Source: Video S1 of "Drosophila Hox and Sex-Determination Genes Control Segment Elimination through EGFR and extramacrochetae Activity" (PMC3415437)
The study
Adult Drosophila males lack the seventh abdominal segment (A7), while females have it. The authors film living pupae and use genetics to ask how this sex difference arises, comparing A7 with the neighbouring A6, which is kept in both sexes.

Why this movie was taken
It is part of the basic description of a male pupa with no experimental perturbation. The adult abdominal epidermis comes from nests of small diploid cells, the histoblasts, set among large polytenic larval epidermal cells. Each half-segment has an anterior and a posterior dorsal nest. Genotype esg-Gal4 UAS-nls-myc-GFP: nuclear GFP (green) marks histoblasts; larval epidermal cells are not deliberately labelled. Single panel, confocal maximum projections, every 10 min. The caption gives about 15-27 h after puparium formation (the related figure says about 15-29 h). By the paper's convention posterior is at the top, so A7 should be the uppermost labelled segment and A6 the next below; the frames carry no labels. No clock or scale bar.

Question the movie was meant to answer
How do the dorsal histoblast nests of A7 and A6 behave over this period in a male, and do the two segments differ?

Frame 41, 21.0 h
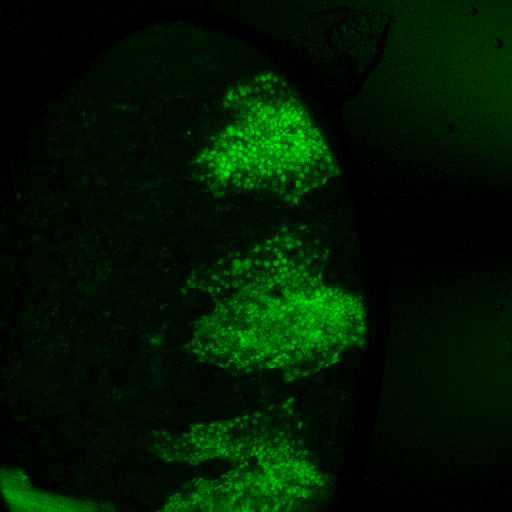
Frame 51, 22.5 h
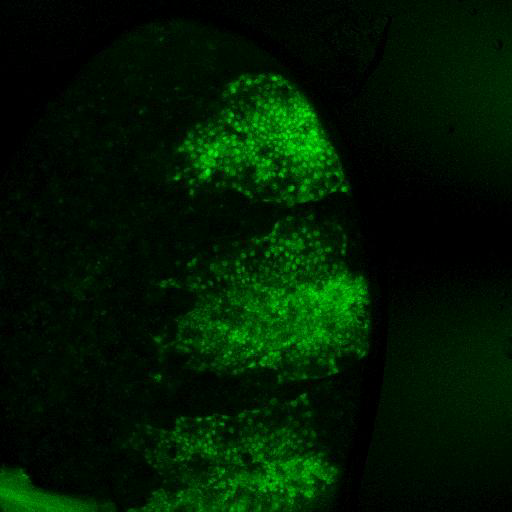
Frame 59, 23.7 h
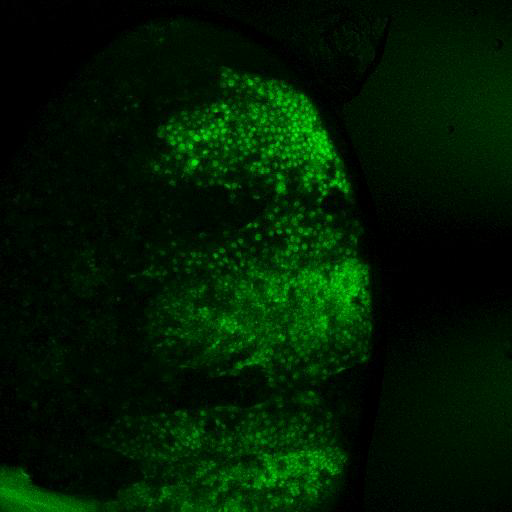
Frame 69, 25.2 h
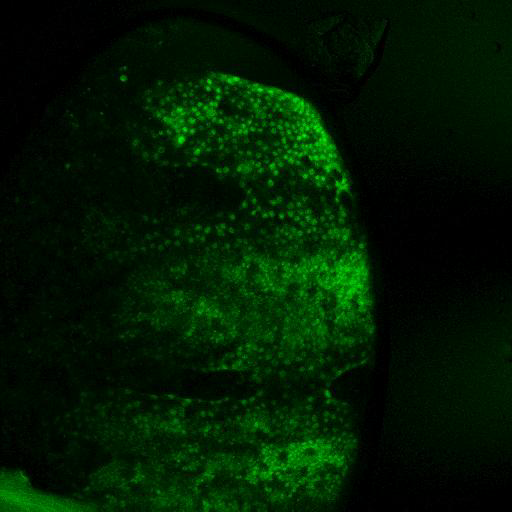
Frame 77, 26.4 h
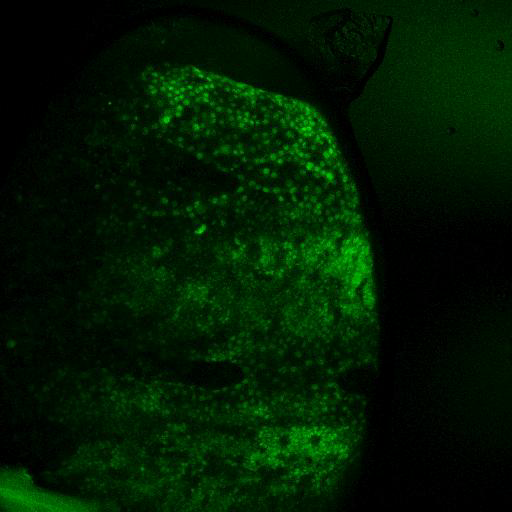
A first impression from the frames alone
A6 loses nuclear GFP signal while A7 stays bright. Seen: at 15 h the anterior nests of A7 and A6 are about equally bright. By 25-27 h most of A6 and A5 is dim apart from flank patches, while A7 nuclei remain bright. The notes discuss spacing but not intensity per nucleus. Inference: fewer divisions in A7 would dilute GFP less, A7 could keep esg-Gal4 active longer (a less mature state), or A7 may lie nearer the focus or consist of larger nuclei. Uniform bleaching alone would not explain a segment difference.

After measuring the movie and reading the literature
A7 nuclei dim less than A6, slightly
In one side of one male fly pupa, abdominal segments A7 and A6 both dim as they spread, and A6 ends only modestly dimmer; its cells are known to divide more and be smaller, which probably explains it, but this movie cannot test the cause.

The tests that would establish the cause (GFP per nucleus, division counts, a ubiquitous nuclear marker, an esg reporter, a female) cannot be run on these files. Everything measured comes from one side of one male pupa.

What is seen is narrower than the first reader wrote. Both segments dim. Signal per labelled area falls from 108 to 48 in A7 and from 111 to 42 in anterior A6; over frames 41-81 the losses are 42% and 47%. Their ratio drifts from 0.99 to 1.15-1.18, and this withstands moving the region edges. No pixel saturates. A5 follows A6 closely.

The strong impression of contrast comes from single nuclei. The peak ratio rises from 1.04 to 1.75, but A7 nuclei resolve as dots while those of A6 merge. Blurring both equally leaves 1.34-1.48 at frame 81, against 1.08-1.17 at frame 1, with an uneven course between. The sign reverses at the far flank, where A6 is brighter.

A6 does not lose protein overall. Totals rise in parallel to frame 59, 1.77-fold in A7 and 1.68-fold in anterior A6. Afterwards it is A7 whose total falls more, 31% against 3%, or 25% against 7% with wide regions. Cells turning over the edge may contribute.

The likeliest cause is the one the paper already documents: male A7 cells divide less and are larger, at 0.47 of A6 in number in four other animals. Equal totals shared among half as many nuclei would give each A7 nucleus about twice the GFP. This is inference across animals, from maximum projections. A simulation of density alone did not reproduce the peak difference, so imaging must contribute.

Longer esg-Gal4 activity in A7 is neither needed nor excluded. The driver is known to fade. The late fall in A7 total speaks against it. The permanent-driver movie S4 does not decide: A7 is brighter in the first frame on both sides, but dimmer by frame 13.

The paper's own figures display the difference without comment: Fig 1A'', from this movie, and one fixed pupa, Fig 1D. Fig S1I shows no clear difference. No other movie opened (0 of 5) has this marker at this age. What remains new is a modest, unreplicated brightness divergence, most simply a by-product of reported cell number and size; it is not evidence of a new state of A7.

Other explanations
(1) Resolution, focus or curvature as the whole cause: about 20%; as a contributor, likely. For: equal blurring reduces the peak ratio (1.75 -> 1.34-1.48 at frame 81), 1.17 at frame 1 with 3 px blur; sign reverses at the flank. Against: areal means, which blur does not change, still diverge from 0.99 to 1.15-1.18. (2) esg-Gal4 active longer in A7: about 10%. For: the driver is known to fade, from about 24 h in PMC4207640. Against: late total GFP falls more in A7 than in A6 (25-31% v 3-7%), though tissue turning over the limb or cell loss could cause that. S4 does not decide: A7/A6 with a permanent driver is 1.42 and 1.19 (left, right) at frame 1 but 0.97 and 1.09 at frame 9, and 0.85 and 0.93 at frame 13, and the line still carries esg-Gal4. (3) Bleaching: may add to dimming of both; cannot alone create a segment difference. (4) Wrong segment: unlikely, labels match Fig 1A.

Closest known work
PMC3415437 (source, opened, passages): nearest. Same movie; reports fewer, larger A7 histoblasts and esg fading; does not state the GFP intensity difference. Left as new: only a small unquantified-in-print brightness divergence in 1 pupa. PMC4207640 (opened, passages): esg-Gal4 in all histoblasts before 24 h then fading, Abd-B highest in A7; no A7/A6 GFP comparison in passages read. PMC2672598 (opened, passages): EGFR drives phase-two divisions; no GFP dilution by segment in passages read. PMC8967408 (opened, passages): histoblast growth; nothing on this in passages read. The earlier A7 study (ref 15) was not found in the open search and was not read.

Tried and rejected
Saturation, gain steps, spliced frames: only frame 82 odd. ROI jitter and threshold, wide ROIs: trends hold. Equal blurring: reduces but does not remove the peak ratio. Counting A6a nuclei: abandoned, unresolved. Density simulation: failed to reproduce the effect. S4 fixed patches (1.82 and 1.22 at frame 1) replaced by masked ROIs, which reverse with time: inconclusive. S7 and S8: histoblasts hidden by large cells and blood cells. S9 is a cross-section without A6. S2 is a different marker.

